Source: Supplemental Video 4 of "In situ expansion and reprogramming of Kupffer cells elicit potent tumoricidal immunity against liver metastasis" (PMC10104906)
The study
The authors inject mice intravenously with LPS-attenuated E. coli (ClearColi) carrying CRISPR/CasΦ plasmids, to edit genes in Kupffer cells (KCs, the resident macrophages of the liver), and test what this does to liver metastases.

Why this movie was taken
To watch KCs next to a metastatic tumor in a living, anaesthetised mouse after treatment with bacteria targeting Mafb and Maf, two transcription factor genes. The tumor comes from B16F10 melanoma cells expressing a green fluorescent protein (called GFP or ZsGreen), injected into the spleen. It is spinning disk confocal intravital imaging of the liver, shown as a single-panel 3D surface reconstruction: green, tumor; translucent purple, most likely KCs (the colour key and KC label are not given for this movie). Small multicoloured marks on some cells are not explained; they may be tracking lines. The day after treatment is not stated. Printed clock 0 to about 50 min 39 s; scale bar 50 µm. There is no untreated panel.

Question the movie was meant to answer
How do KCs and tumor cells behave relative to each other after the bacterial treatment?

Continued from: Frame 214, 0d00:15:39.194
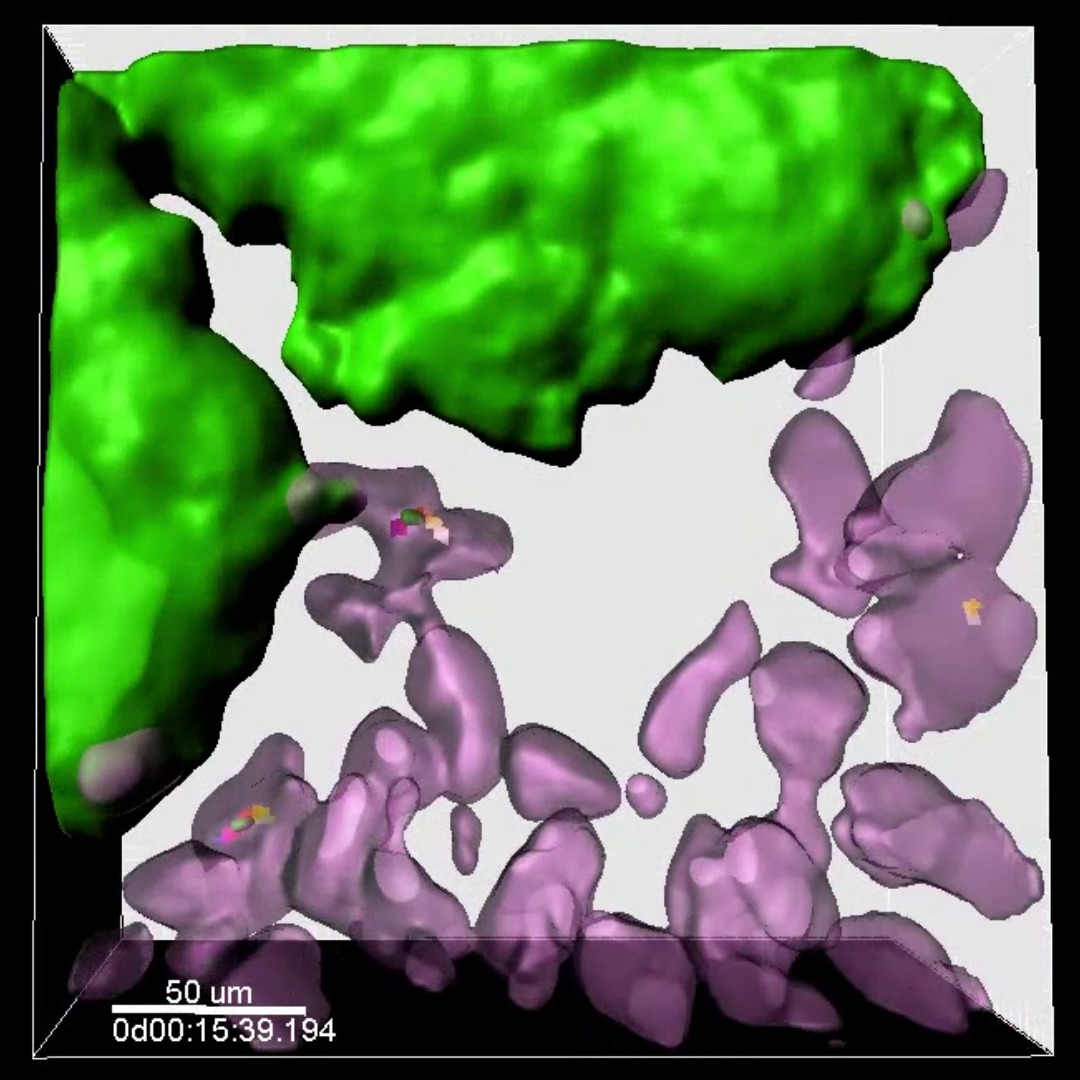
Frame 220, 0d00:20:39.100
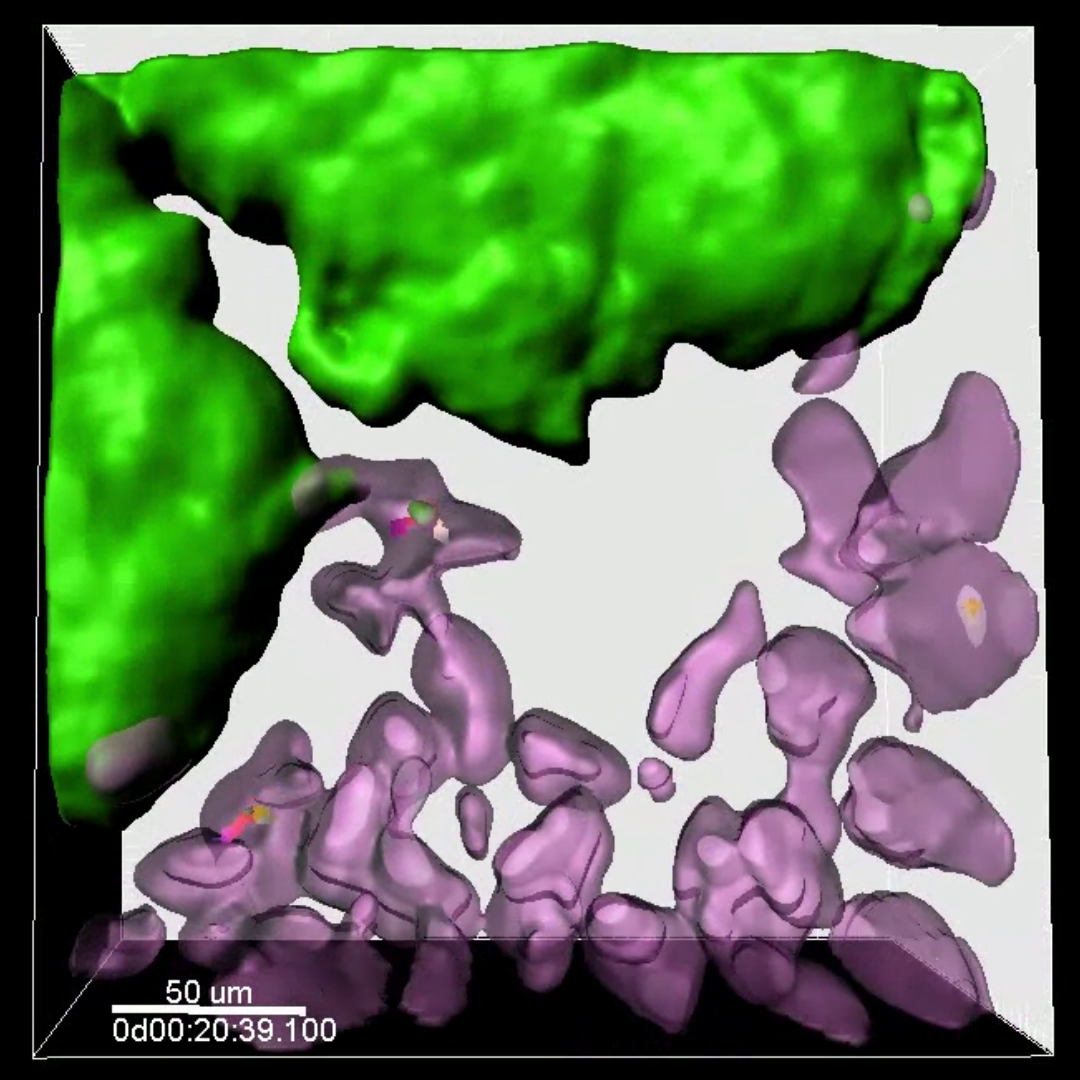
The branched Kupffer cell still holds its tumor fragment after about 15 minutes, and the fragment begins to look larger. The ZsGreen/GFP-positive bead remains apart from the tumor projection and goes from a flat body about 6 by 4 µm to a rounder one about 7 by 6 µm, which favors retention or added material over digestion, though a turn or rise toward the surface threshold could do the same. It moves about 3 µm, as does its host, and more distant KCs shift up to about 5 µm, so drift explains this better than transport inside the cell.

The smaller speck in the KC nearer the lower tumor mass shrinks to a remnant about 2 µm wide, still moving with its host. Digestion could shrink it, but so could a slight dimming toward the surface threshold.

Sharp ridges appear on many KCs at once, so a shift in depth or in surface rendering is likelier than simultaneous ruffling. The same caution applies to the shrinking KC profile at the upper tumor's far edge. One large distant KC's broad stub narrows to a small knob on a thin neck, possibly a withdrawing process. Both tumor masses persist without clear loss.

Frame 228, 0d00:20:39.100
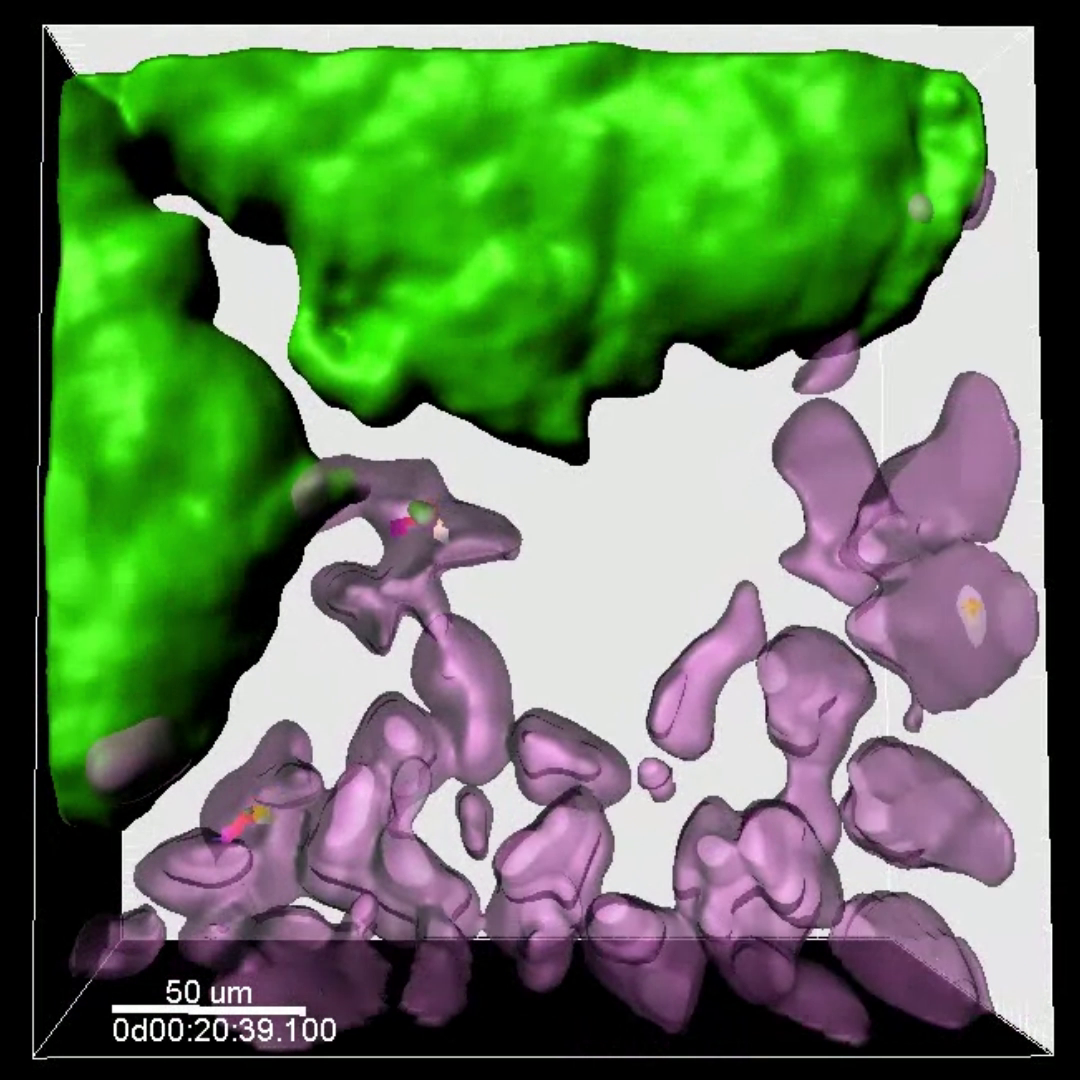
The Kupffer cells, the melanoma and the bead in the branched KC are unchanged because the clock is held at 20 min 39 s. This adds nothing on fragment retention, digestion or KC motility.

One feature of this time point deserves caution. The large, rounded KC far from the bead-bearing cell has a pale oval gap about 14 µm long and 7 µm wide in its surface, with the short coloured mark inside it. A macrophage that has swallowed something can hold it in a vacuole that excludes the cell's own label, so this might be a phagosome. However, the gap contains no visible ZsGreen/GFP-positive material, and another large KC nearby showed a similar pale oval during the first 10 minutes, which was gone once the tissue had shifted by 15 min 39 s. The gap is therefore more likely where the edge of the imaged volume cuts the cell open. A real vacuole should keep its place within the cell and perhaps shrink as its contents are broken down, whereas a cut should change as the tissue drifts.

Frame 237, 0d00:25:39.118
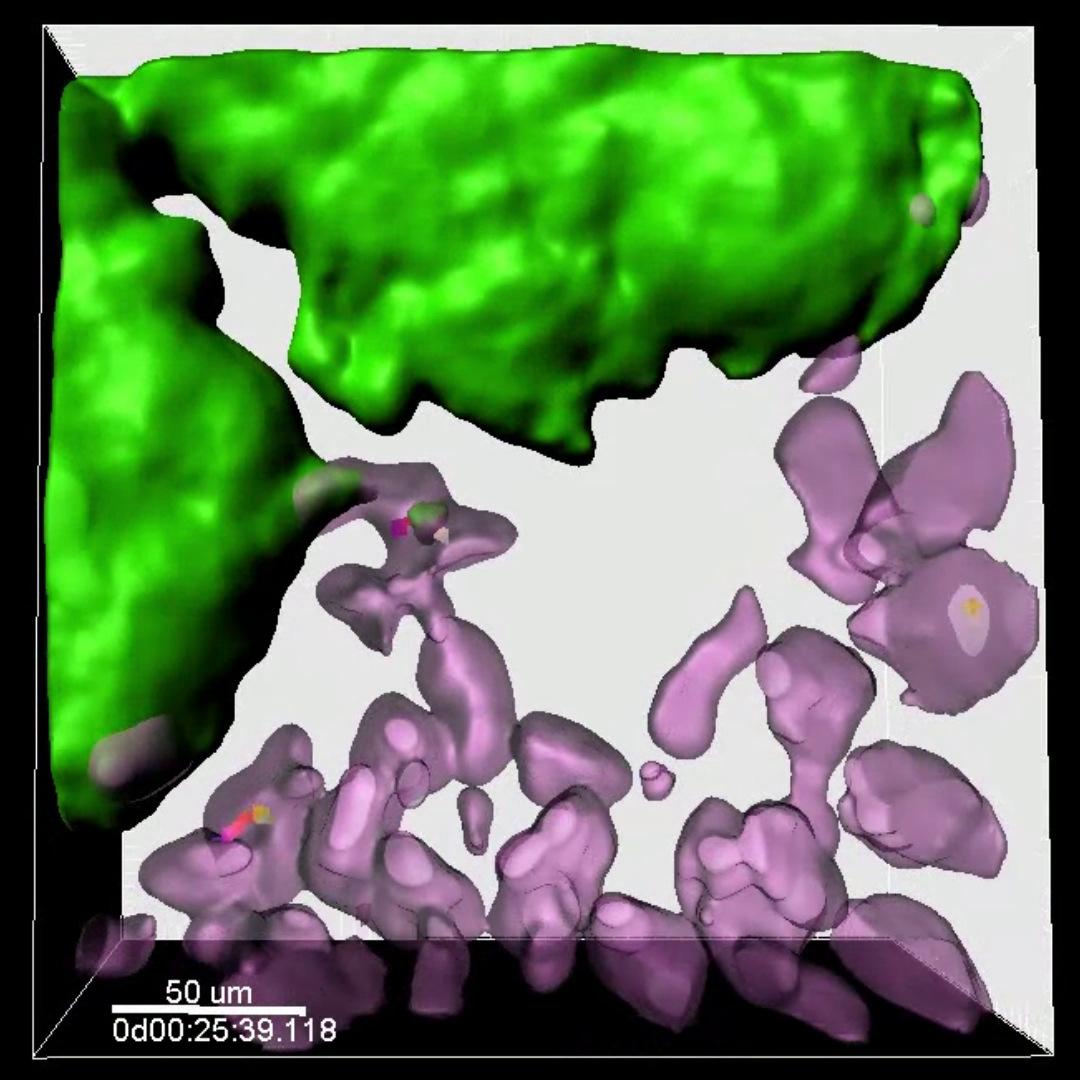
The tumor fragment in the branched Kupffer cell keeps enlarging, opposite to what digestion alone would predict. The ZsGreen/GFP-positive bead widens from about 7 to 11 µm and gains a lower lobe, while its host barely moves. The KC may have added more tumor material, or two tumor-containing phagosomes may have clustered or fused. However, the tumor projection does not clearly shorten and stays separate from the bead, so no source is visible. A rise in signal above the surface threshold, or a dim part coming into depth, could also enlarge it.

The pale gap in the large distant KC also widens, from about 7 to 10-11 µm, and still holds no visible tumor signal. This favors a clipped part of the cell over a shrinking phagosome. That KC's small knob shrinks to a stub, consistent with process withdrawal. Ridges soften across many KCs together, supporting a rendering effect. The remnant of the smaller speck drops from view in its KC, and the tumor masses show no clear loss.

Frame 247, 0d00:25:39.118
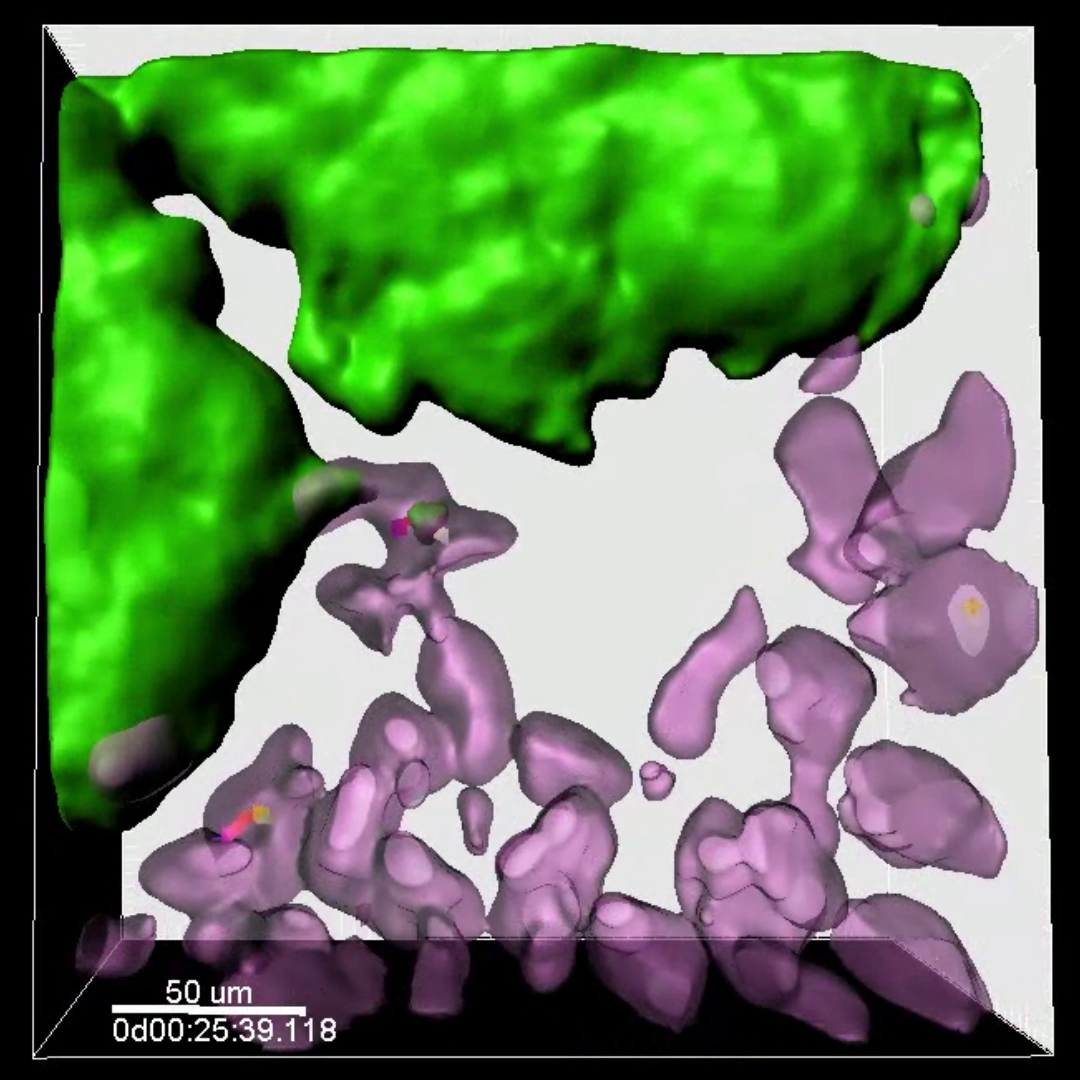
The Kupffer cells, the melanoma and the enlarged bead in the branched KC are unchanged because the clock is held at 25 min 39 s. The bead has now grown over two successive time points, which a single flicker would not explain. A second bite or merged phagosomes should leave it larger for several more, whereas a signal hovering near the surface threshold should let it shrink back or split.

The layout here helps frame the question. Few KCs touch the tumor edge, and most sit tens of micrometers away, across a zone with no labelled surfaces. In a mouse model of pancreatic liver metastasis, KCs stayed at the periphery of lesions and seldom contacted cancer cells (PMC10564762), so access to tumor cells may limit uptake as much as appetite does. That is only a guess here, since the opaque tumor surface could hide KCs within or behind it, and the seemingly empty zone may hold unlabelled liver cells.

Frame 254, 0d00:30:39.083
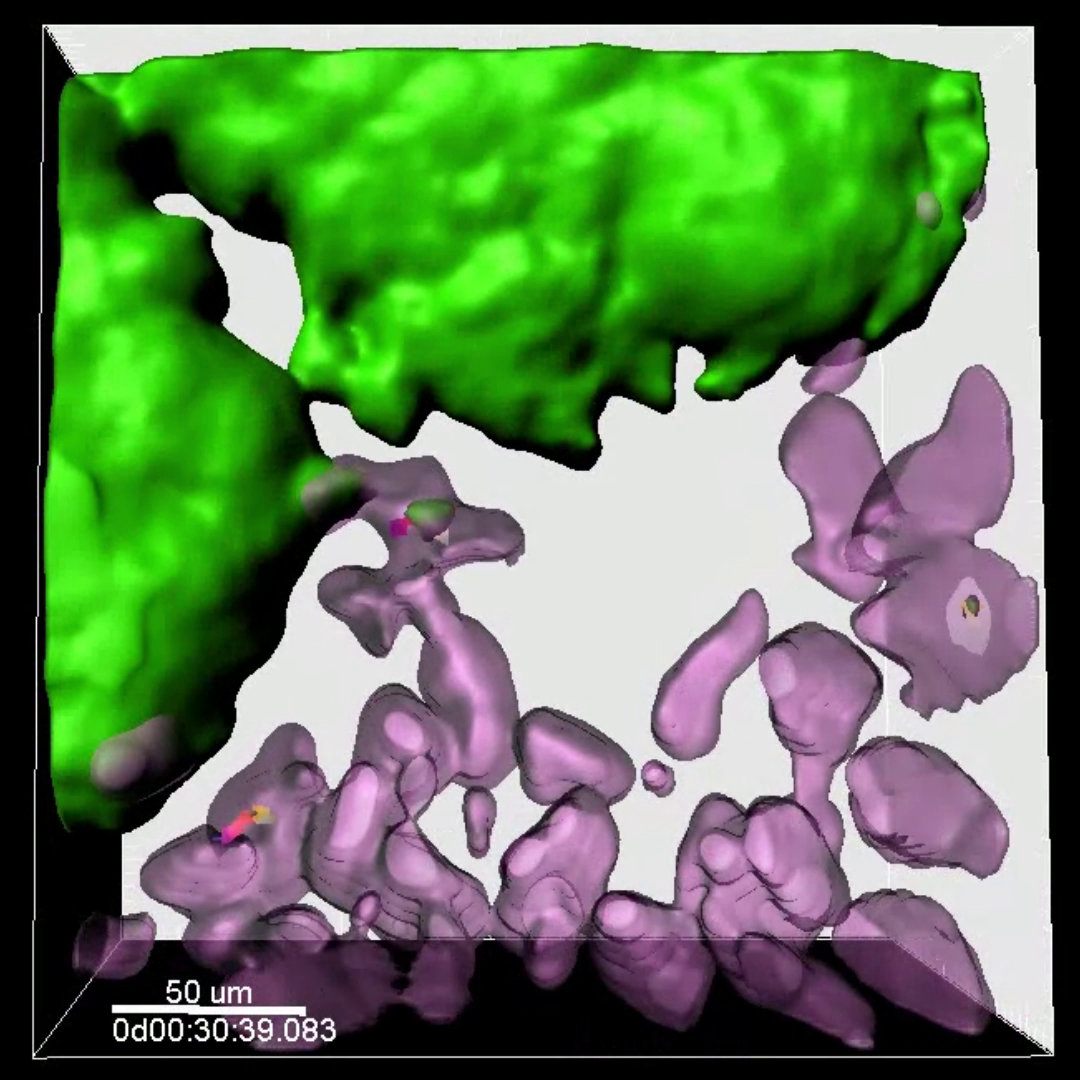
A third Kupffer cell now has tumor-positive material within its outline. A ZsGreen/GFP-positive speck about 5 µm long appears inside the pale gap of the large distant KC, right at the short mark, which strengthens the idea that the marks follow fragments. The gap itself still looks like a cut through the cell rather than a phagosome, so the speck may simply be exposed there. The visible tumor edge lies tens of micrometers away, so a fresh bite is unlikely. The KC may have caught debris carried in the sinusoid, or an older fragment may have come into depth or risen above the surface threshold. A trace of the smaller speck also returns at the same place in the KC nearer the lower mass, which points to a dim fragment hovering around detection rather than one digested.

The bead in the branched KC enlarges again, to about 12 µm wide, its third successive rise, which favors added or merged material over momentary flicker, still without an observed source. Its host now joins the neighboring KC through a thicker neck, possibly contact or surface fusion. The two tumor masses newly meet in view and the upper margin grows more jagged, but neither mass visibly shrinks.

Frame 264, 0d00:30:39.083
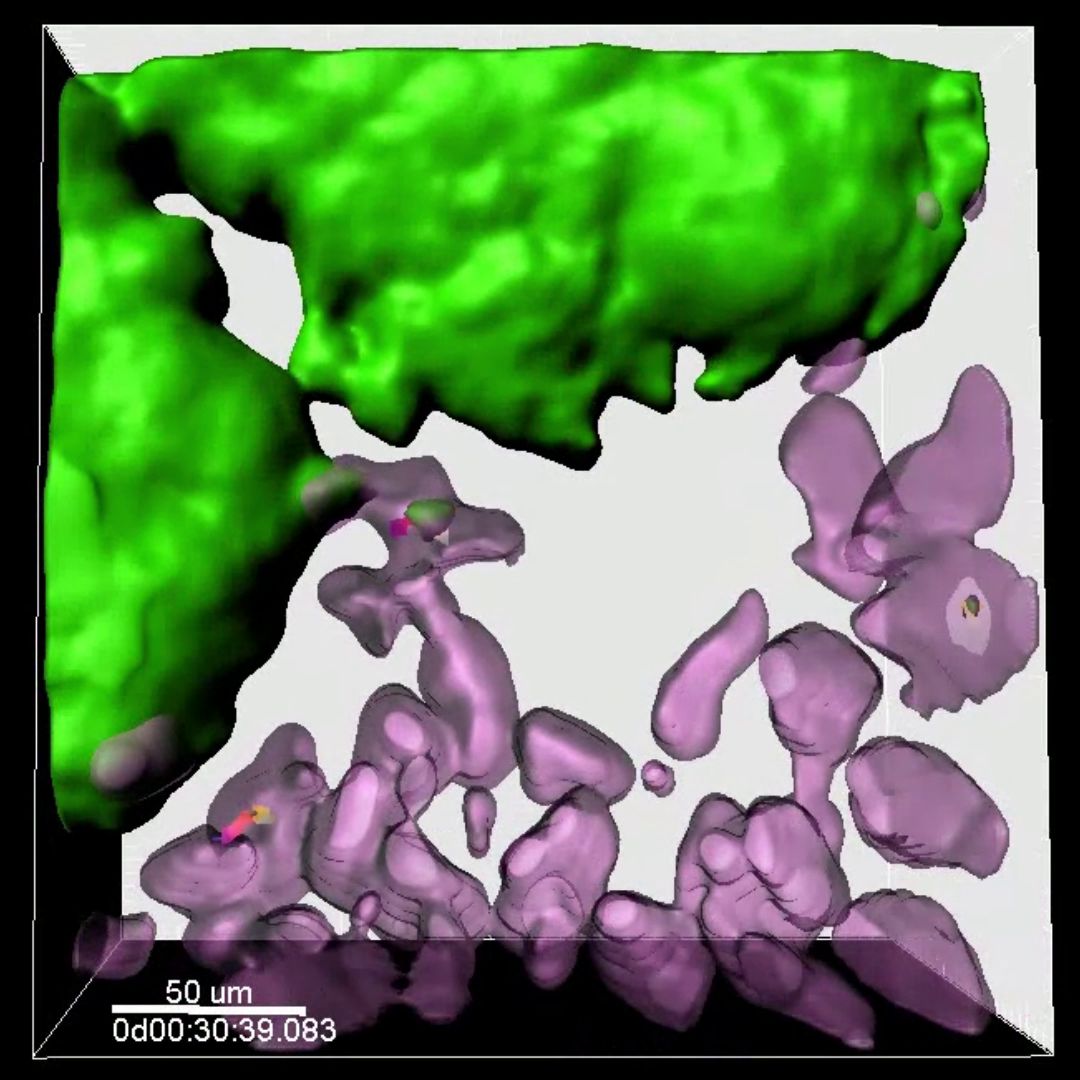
The Kupffer cells, the melanoma and the tumor-positive pieces are unchanged because the clock is held at 30 min 39 s. The speck in the distant KC therefore still rests on a single time point, and the enlarged bead in the branched KC gains no further support.

The sizes of these pieces hint at what the KCs may be handling. B16F10 cells are usually about 12-15 µm across when rounded. The bead is about 12 µm long but only about 7 µm high in this view, so it is probably less than a whole tumor cell, though a shrunken dying one is possible. The 5 µm speck fits a bitten fragment or an apoptotic body better than an intact cell. Surface smoothing makes these sizes approximate. If this is uptake, it removes material on a scale far below that of the tumor masses, so their unchanged bulk over half an hour does not argue against it.

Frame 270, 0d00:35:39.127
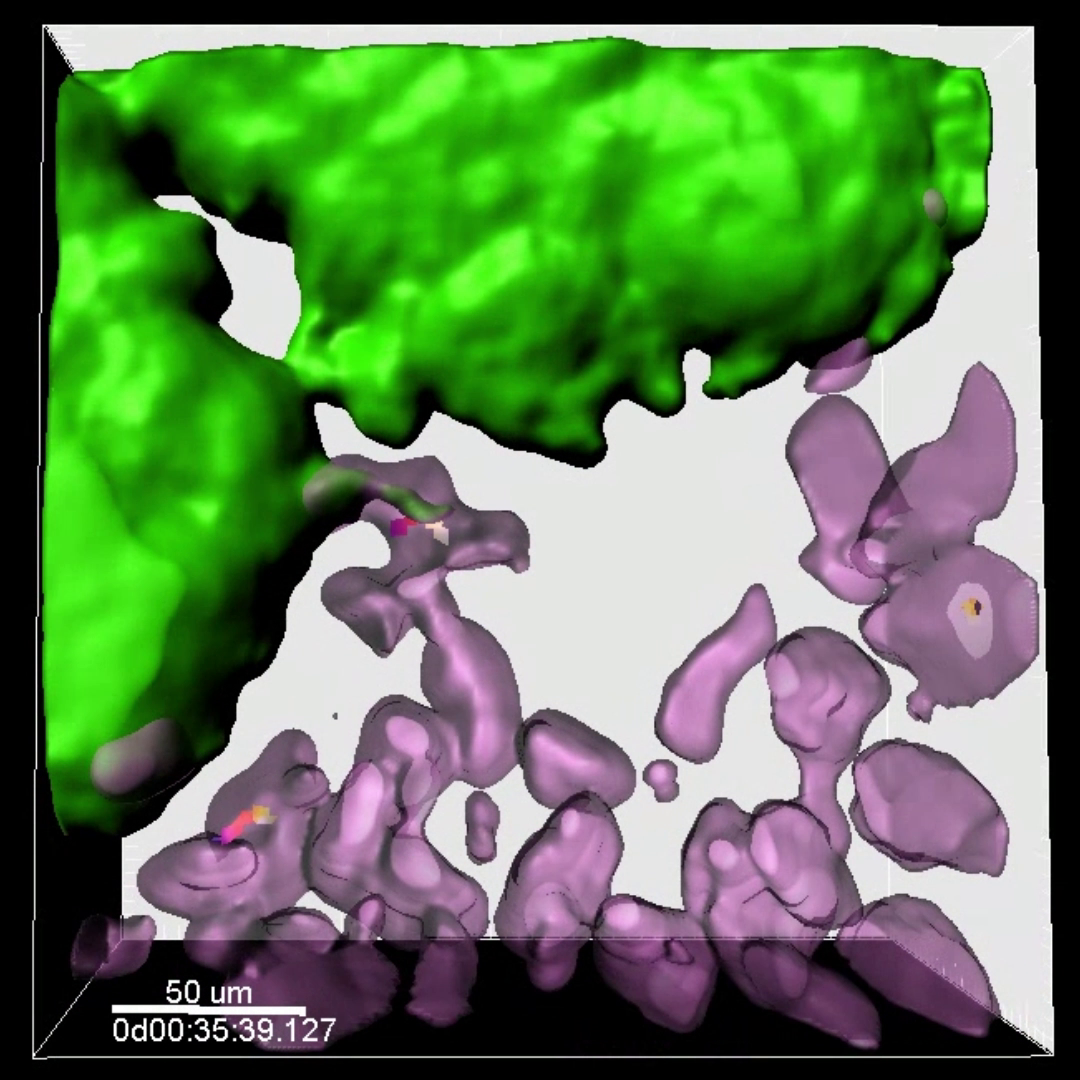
The tumor piece in the branched Kupffer cell now looks connected to the tumor, which weakens the uptake story. The separate bead is gone, and the ZsGreen/GFP-positive projection continues across the former gap as a thin, curved strand ending where the bead sat. My earlier reading of a pinched-off, retained fragment now looks too strong: a dim neck hovering around the surface threshold could have made a continuous melanoma protrusion look cut. A real fragment whose surface fuses with a newly extended protrusion, or a KC drawing out a fresh strand, remains possible. In each case, the KC and tumor appear closely engaged, though overlap in depth is not excluded.

The speck in the large distant KC has shrunk to a dark sliver within five minutes, probably too fast for digestion, while the pale gap persists. This favors flickering detection, a depth change or moving debris over a stable phagosome, and the trace in the KC nearer the lower mass is lost again. KC bodies otherwise stay in place, but a tiny TIM4-positive dot appears in the open zone between the branched KC and the KC nearer the lower mass, perhaps the tip of a process or a cell coming into depth. Neither tumor mass clearly shrinks.

